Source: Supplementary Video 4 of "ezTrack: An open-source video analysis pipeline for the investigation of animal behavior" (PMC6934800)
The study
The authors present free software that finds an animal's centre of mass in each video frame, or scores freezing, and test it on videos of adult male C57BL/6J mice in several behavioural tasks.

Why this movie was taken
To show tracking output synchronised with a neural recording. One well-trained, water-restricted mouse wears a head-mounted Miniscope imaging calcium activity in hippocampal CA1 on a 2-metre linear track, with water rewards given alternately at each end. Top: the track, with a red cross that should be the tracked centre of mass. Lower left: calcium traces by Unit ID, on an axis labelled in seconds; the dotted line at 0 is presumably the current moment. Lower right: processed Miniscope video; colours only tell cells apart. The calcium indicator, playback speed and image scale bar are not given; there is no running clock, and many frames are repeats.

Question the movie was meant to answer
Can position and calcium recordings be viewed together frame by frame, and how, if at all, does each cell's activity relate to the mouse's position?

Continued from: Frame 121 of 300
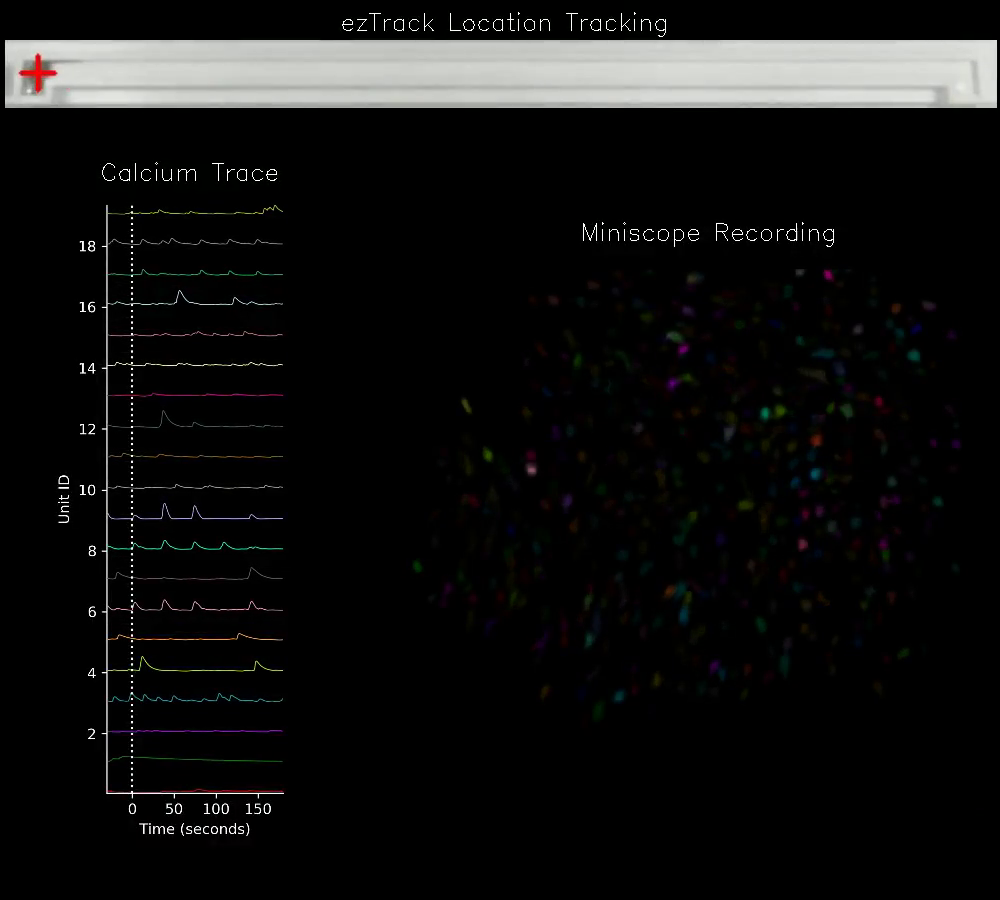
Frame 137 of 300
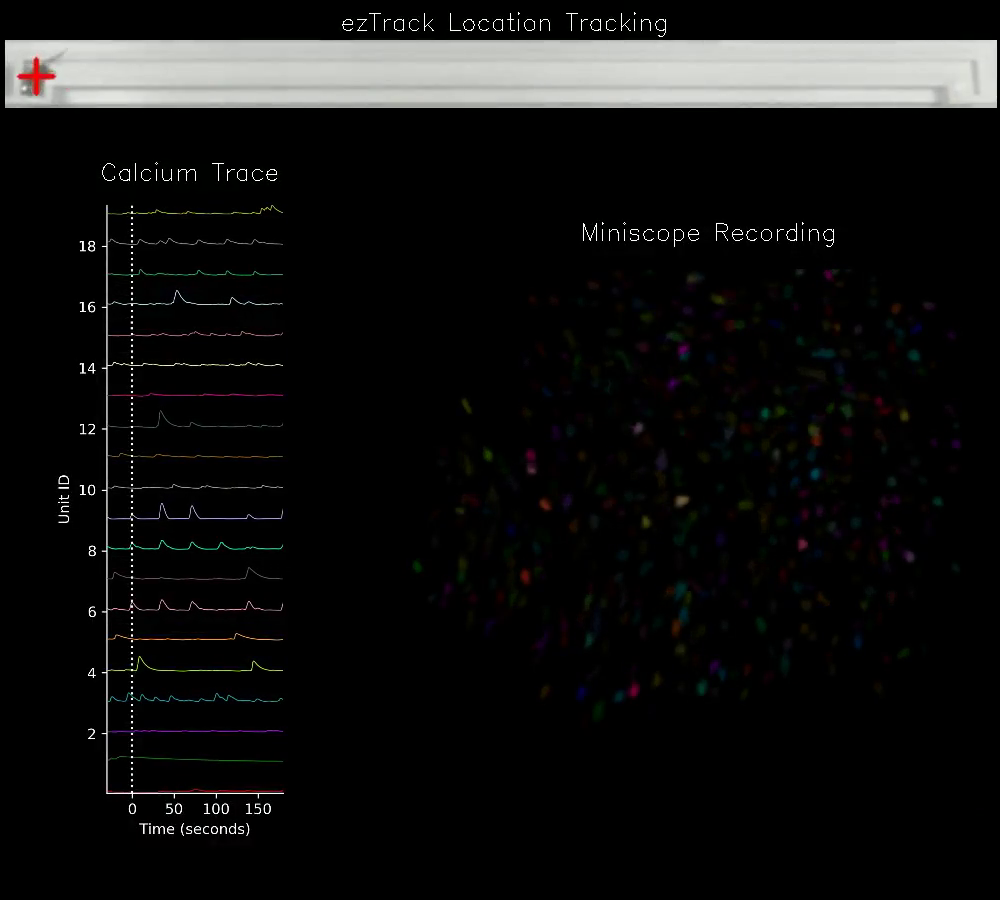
The mouse is still parked at the far reward end, where a scattered group of CA1 cells switches on almost together. Its centre of mass shifts by only about 1 cm, but near the end of the interval the tail slants off the track's axis, so its posture is changing, perhaps as it starts to turn. In the first half, about twenty separated cells brighten within a short burst and mostly stay bright; little is added in the second half, while some approach cells keep fading.

The burst comes before the tail moves, so a turning movement is not its cause. It is about as tight as the cluster of onsets at mid-track on the outbound run, so near-joint recruitment is not special to standing still. Reward consumption, a head movement or a sharp-wave ripple event could cause it, and calcium signals cannot separate them.

Units 6, 8 and 9 rise with the burst and are now at the crests of small transients. Their previous ones had just ended when the movie opened with the mouse at the other end, so they may respond at both ends. That would favour a reward or stopping signal, such as the reward-tuned cells reported in CA1, over a single place field. More visits are needed.

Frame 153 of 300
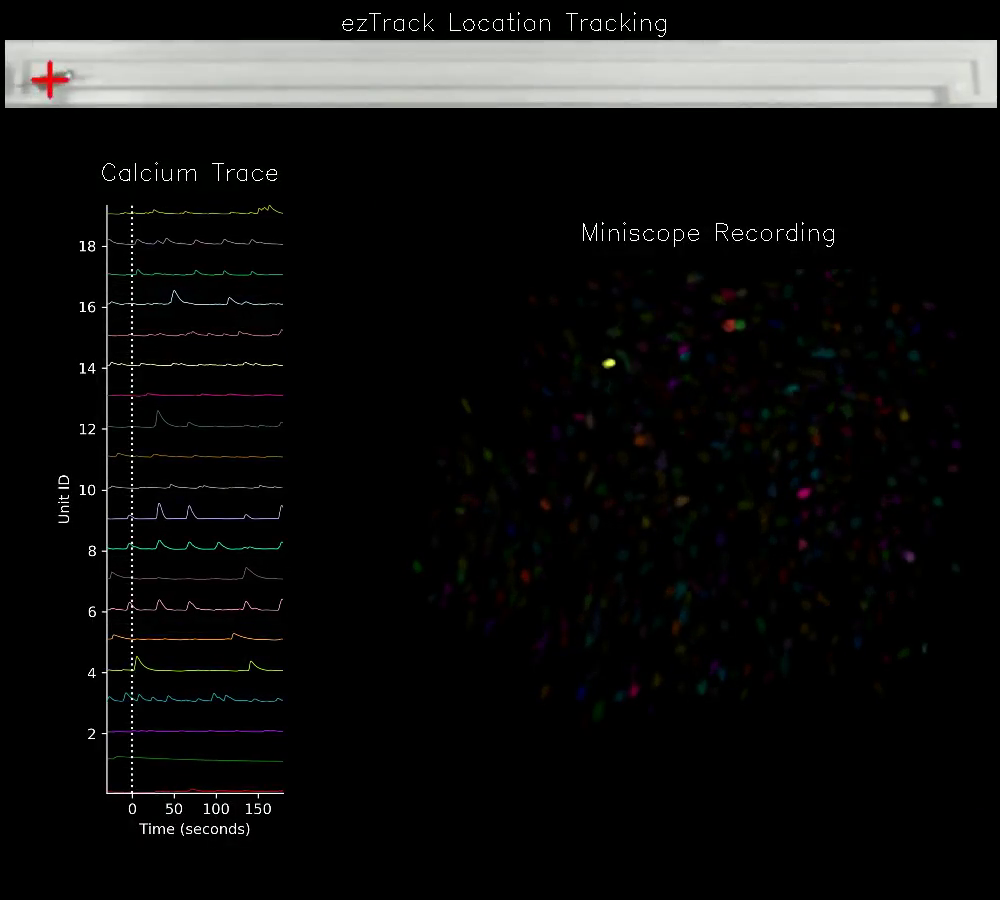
The mouse turns around at the far reward end and starts its return run, and a new set of CA1 cells switches on during the turn. Its tail swings across the track, then its body reverses to face the opposite end. The centre of mass ends only about 3 cm inward, mostly in the last third.

CA1 is quiet at first apart from fading. Then an adjacent pair and several distant cells brighten within a few frames, before the centre moves appreciably inward. One of these climbs to become the brightest cell in the field, and another keeps strengthening. These onsets precede running, so running speed is a poor explanation. Heading, the turning movement, the end of reward or a direction-specific field at the track end all remain possible. Cells from the stop dim, probably through calcium clearance.

Units 6, 8 and 9 are past their crests and falling, which supports a link to the stop rather than departure. Unit 4 is at the foot of a large transient, making it a candidate for the return journey.

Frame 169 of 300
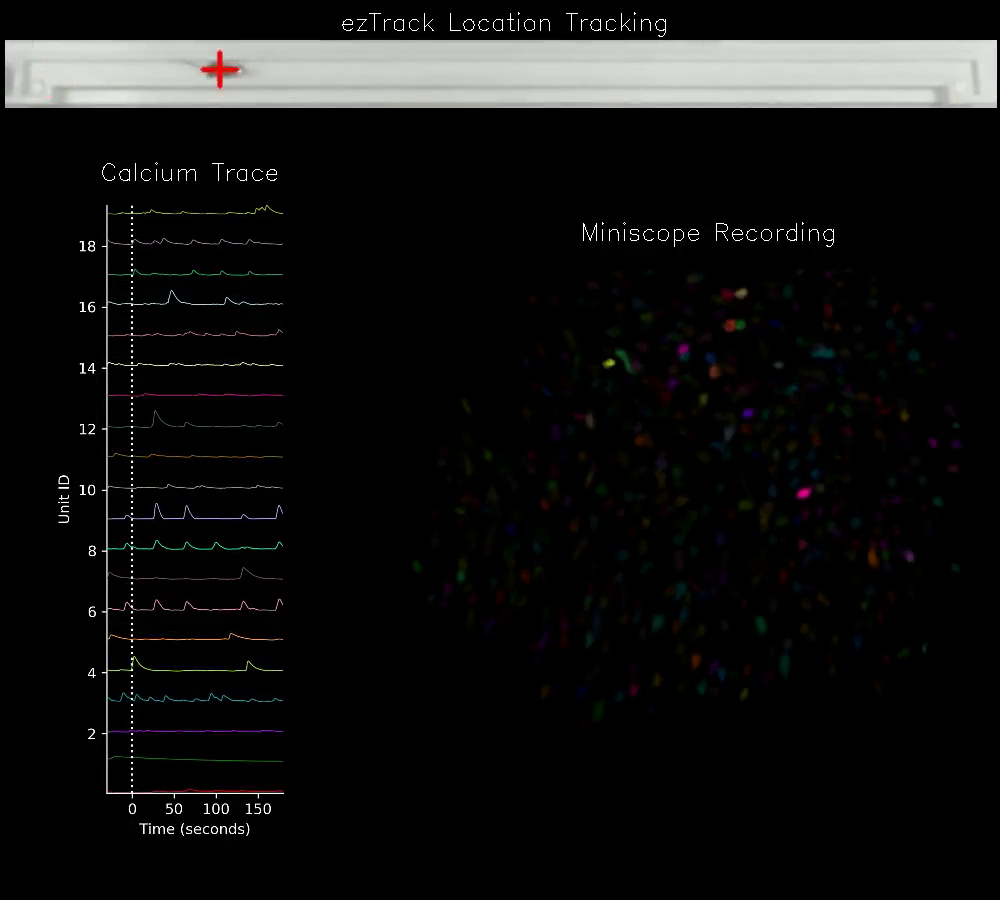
The mouse is accelerating away from the far reward end on its return run, and CA1 is shifting from the cells that came on during the turn to cells active along the way. Its centre of mass covers about 35 cm, slowly at first and then at roughly twice that pace, with the tail trailing toward the reward site.

The cell that peaked during the turn dims steadily, as expected once firing drops and calcium is cleared. The other turn cell strengthens during the slow departure and then stays bright. A cell near the field's edge and an elongated one beside the fading cell rise next. Only once the mouse is moving quickly do several separated cells join. Place fields specific to the return direction could give this order, but because speed rises too, movement is a stronger rival explanation here than at mid-track.

Unit 4 is on the steep rise of its transient, strengthening its link to this departure. Its next peak is about 135 axis units away, whereas 6, 8 and 9 peak together about every 35, so it probably skips a return run. Those three stay low.

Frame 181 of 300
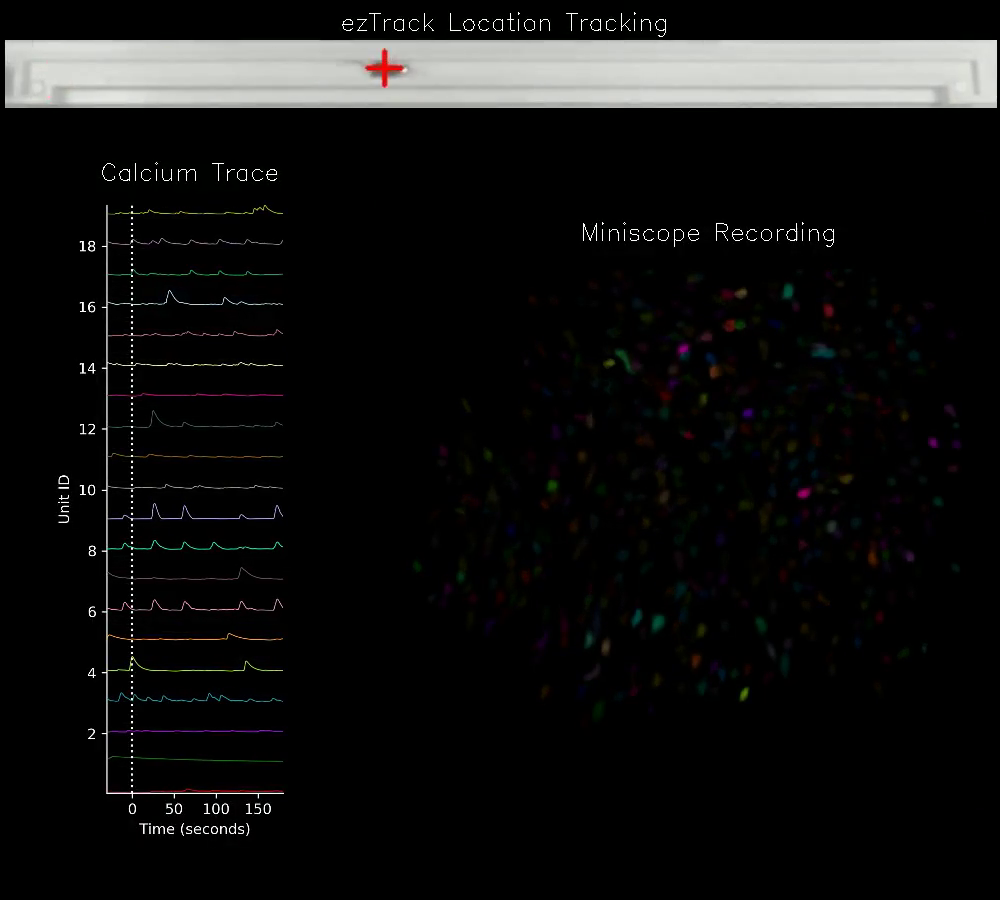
The mouse is in the steady phase of its return run, and CA1 is recruiting more scattered cells. Its centre of mass covers about 35 cm at an almost constant pace, taking it roughly three-quarters of a metre from the reward end it left.

Around mid-interval, cells brighten on opposite sides of the field and near its lower edge. A pale cell and another high in the field follow, and at the end a cell near the upper edge comes up with a few fainter ones. The turn cell and several departure cells keep dimming, probably as calcium is cleared. With pace and heading steady, staggered onsets weaken the movement explanation raised for the acceleration phase; place fields fit, as do time or distance since reward.

Unit 4 is now at its crest. It was quiet when the mouse crossed this stretch outbound, so direction or departure must matter to it, not place alone. Unit 17 makes a small rise, while 6, 8 and 9 stay low.

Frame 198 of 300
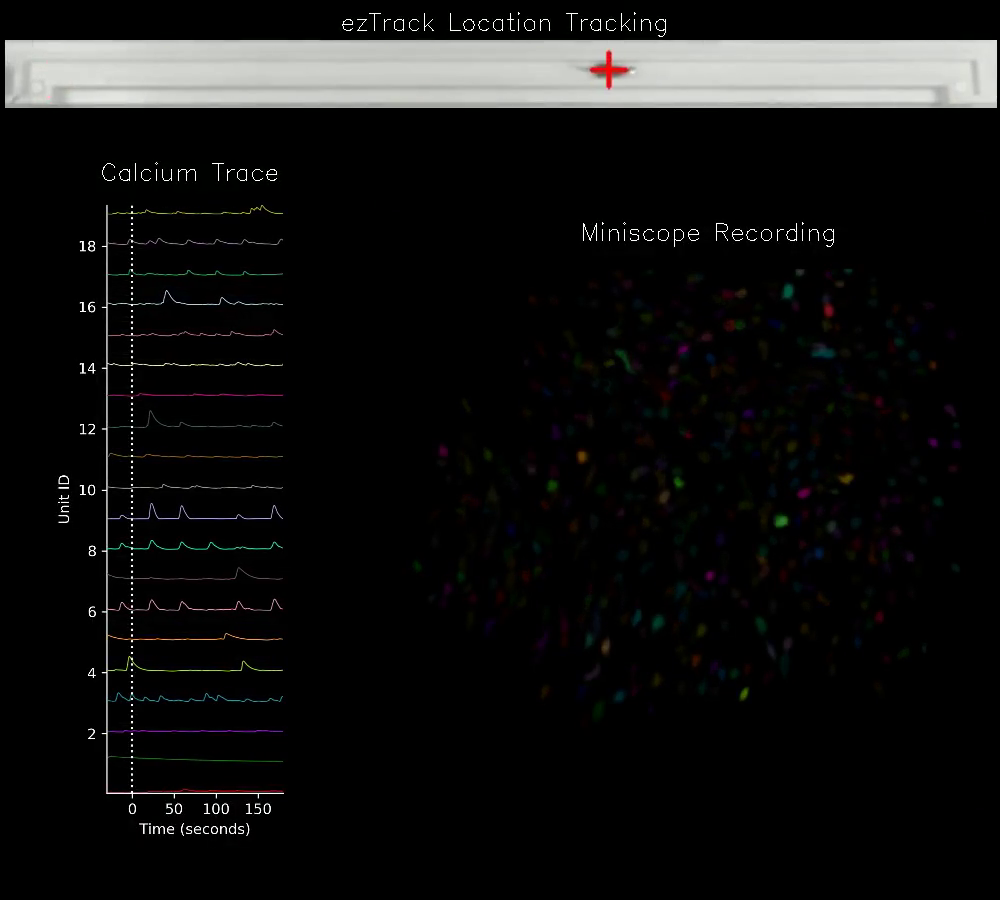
The mouse runs past mid-track on its return, and CA1 hands over to a fresh scattered set of cells. Its centre of mass advances about 47 cm at an almost constant pace, with no turn or braking.

One cell strengthens early, then two more, far from each other, come up before the midpoint. A fourth starts to rise as the mouse reaches mid-track and becomes one of the brightest in the field; near the end, one in the lower part of the field and another at its edge appear. Meanwhile the turn cell and several from earlier in the return fade. Steady speed and heading again favour successive place fields, with time or distance since reward as rivals. The dense cluster of onsets seen at mid-track outbound does not reappear, so the place alone does not trigger it.

Unit 3 rises to a new crest just past mid-track. It also rose before the first departure and on arrival at the far end, so one place field cannot account for it. Unit 4 is decaying, its lingering signal probably calcium clearance. Units 6, 8 and 9 next peak about 24 axis units ahead, whereas the mouse should arrive in about 6 to 7, so a response on arriving at both ends would need a long delay.

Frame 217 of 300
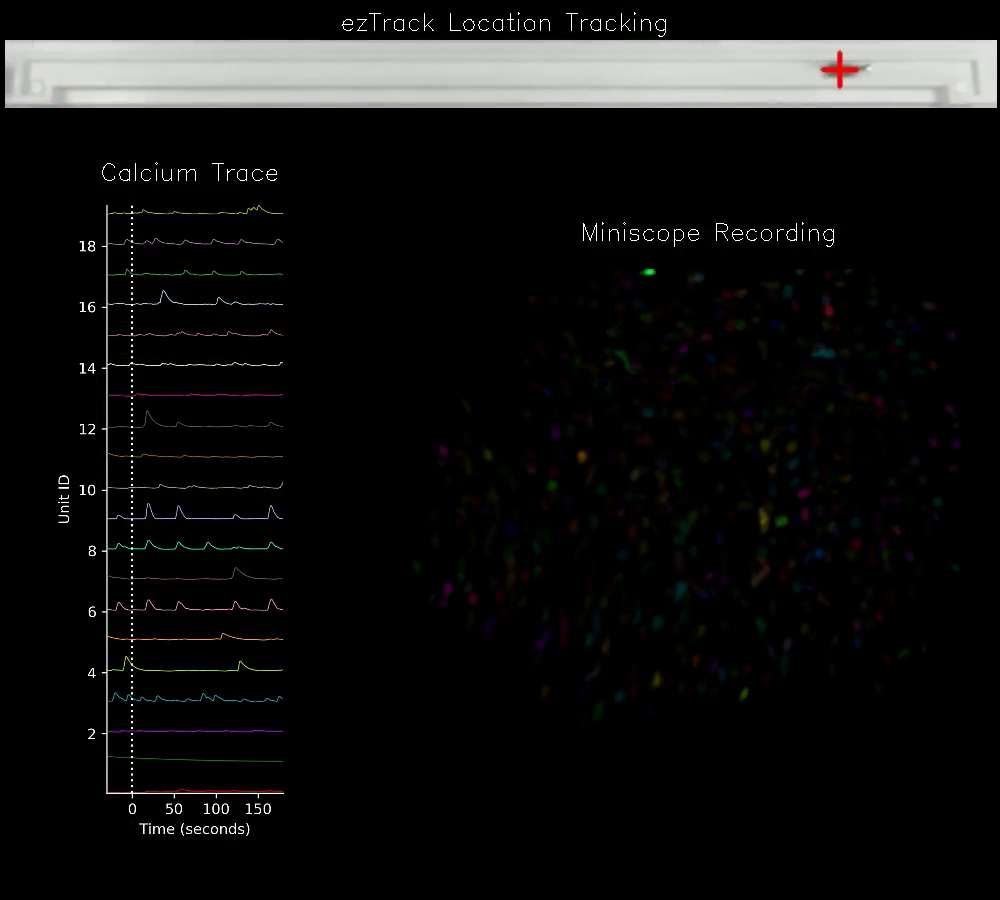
The mouse keeps running back toward its original reward end, and CA1 adds a small set of late-run cells while much of the earlier ensemble fades. Its centre of mass covers just under 50 cm, slowing only slightly and stopping short of the end zone with no turn.

The cell that peaked at mid-track dims steadily, probably through calcium clearance. Its elongated neighbour rises from the first third and stays bright, joined by a dimmer cell below. Around mid-interval a cell at the field's upper margin appears and climbs to become the brightest, although tissue movement at the image edge could contribute. These onsets precede any strong braking, so late-run place fields fit, as do reward anticipation or time since reward. Most of the fainter new cells also came on as the mouse first left this end: two do so within about 3 cm of the same place in both directions, as bidirectional fields would, but others differ by 8 to 40 cm.

Unit 5, which rose over the first 15 to 45 cm of the outbound run, shows no new rise as the mouse recrosses that stretch, suggesting direction or departure sensitivity, or unreliable firing. Units 6, 8 and 9 stay quiet; unit 4 keeps decaying.

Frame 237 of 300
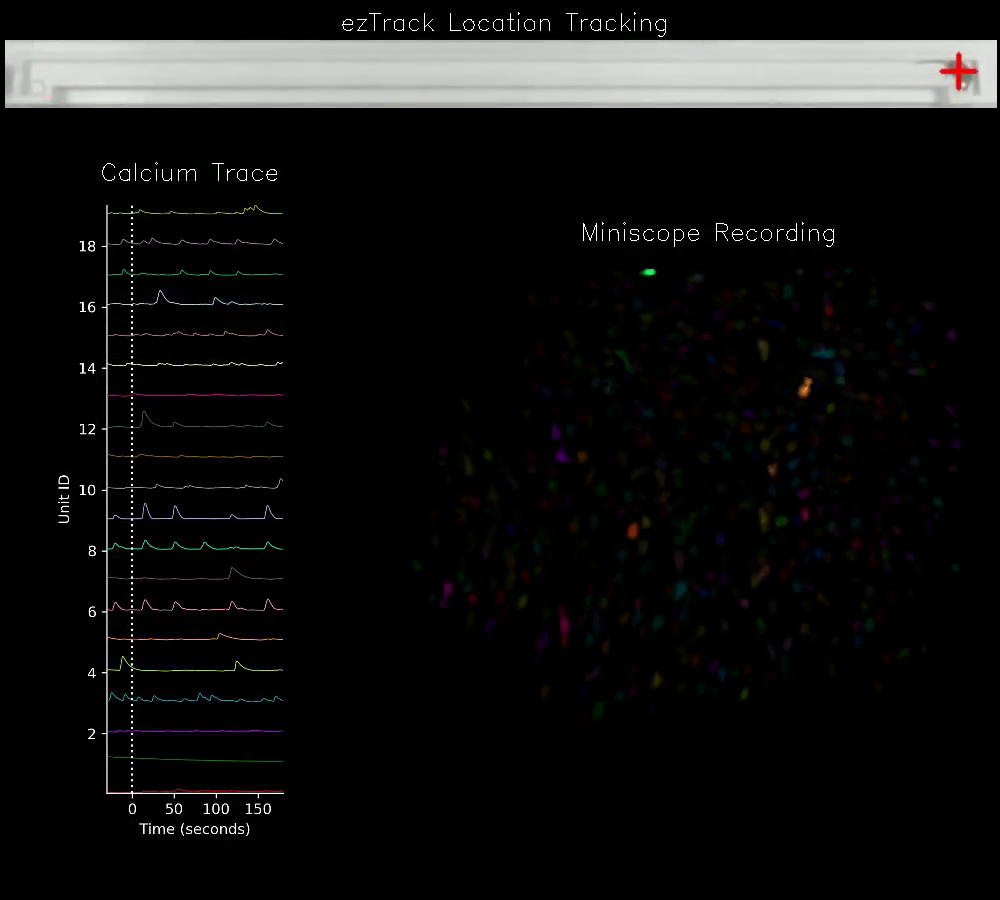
The mouse brakes into its original reward end, and CA1 recruits one set of cells on the approach and another as it stops. Its centre of mass covers about 25 cm with shrinking steps and is almost still at the end; the tail trails back along the track, so it has not turned.

Three widely separated cells brighten early, while the mouse is still moving quickly, favouring late-run fields or reward anticipation over stopping. A fourth, weaker cell follows. Two more high in the field rise only as the body settles, one becoming very bright; arrival, head position or reward could drive them. The cell at the upper margin stays bright, so sustained firing or slow clearance cannot be separated.

Units 6, 8 and 9 stay quiet, their next rises about 10 axis units ahead, later than after the far-end arrival. Arrivals are about 25 to 30 units apart here, so their roughly 35-unit rhythm suits one transient per one-way trip better than per round trip, keeping a response at both ends possible.

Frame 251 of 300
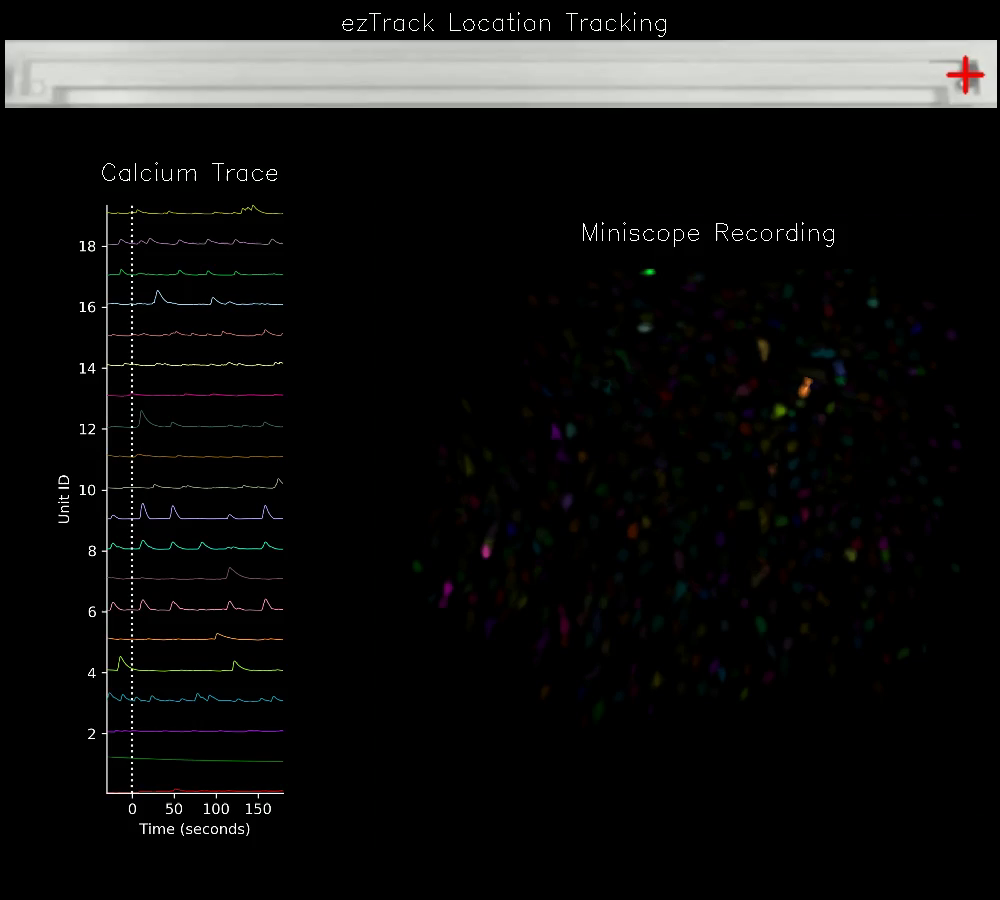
The mouse has settled at its original reward end, and CA1 recruits a new set of cells there. Its centre of mass drifts only about 1 cm farther in as the body swings across the track with the head toward the side wall, as it did at the far end; the tail still trails back along the track, so it has not begun to turn for another run.

Scattered cells brighten one after another: a pale cell starts early, then one at the side of the field and two others rise, then one beside the cell that lit up on arrival, and finally some fainter ones. With the body nearly still, reward, head movement, heading or time since arrival explain this better than position. The spread contrasts with the near-simultaneous onset at the far end. About a third of these cells, including the one beside the arrival cell, had come on near mid-track during the outbound run, so for them a single place field is a poor account. The upper-margin cell dims, probably through calcium clearance, while the arrival cell stays bright.

Units 6, 8 and 9 remain quiet, with their rises still about 9 axis units ahead. At the far end they began soon after arrival, so stopping alone is not their trigger; delayed drinking or another part of the visit could be.

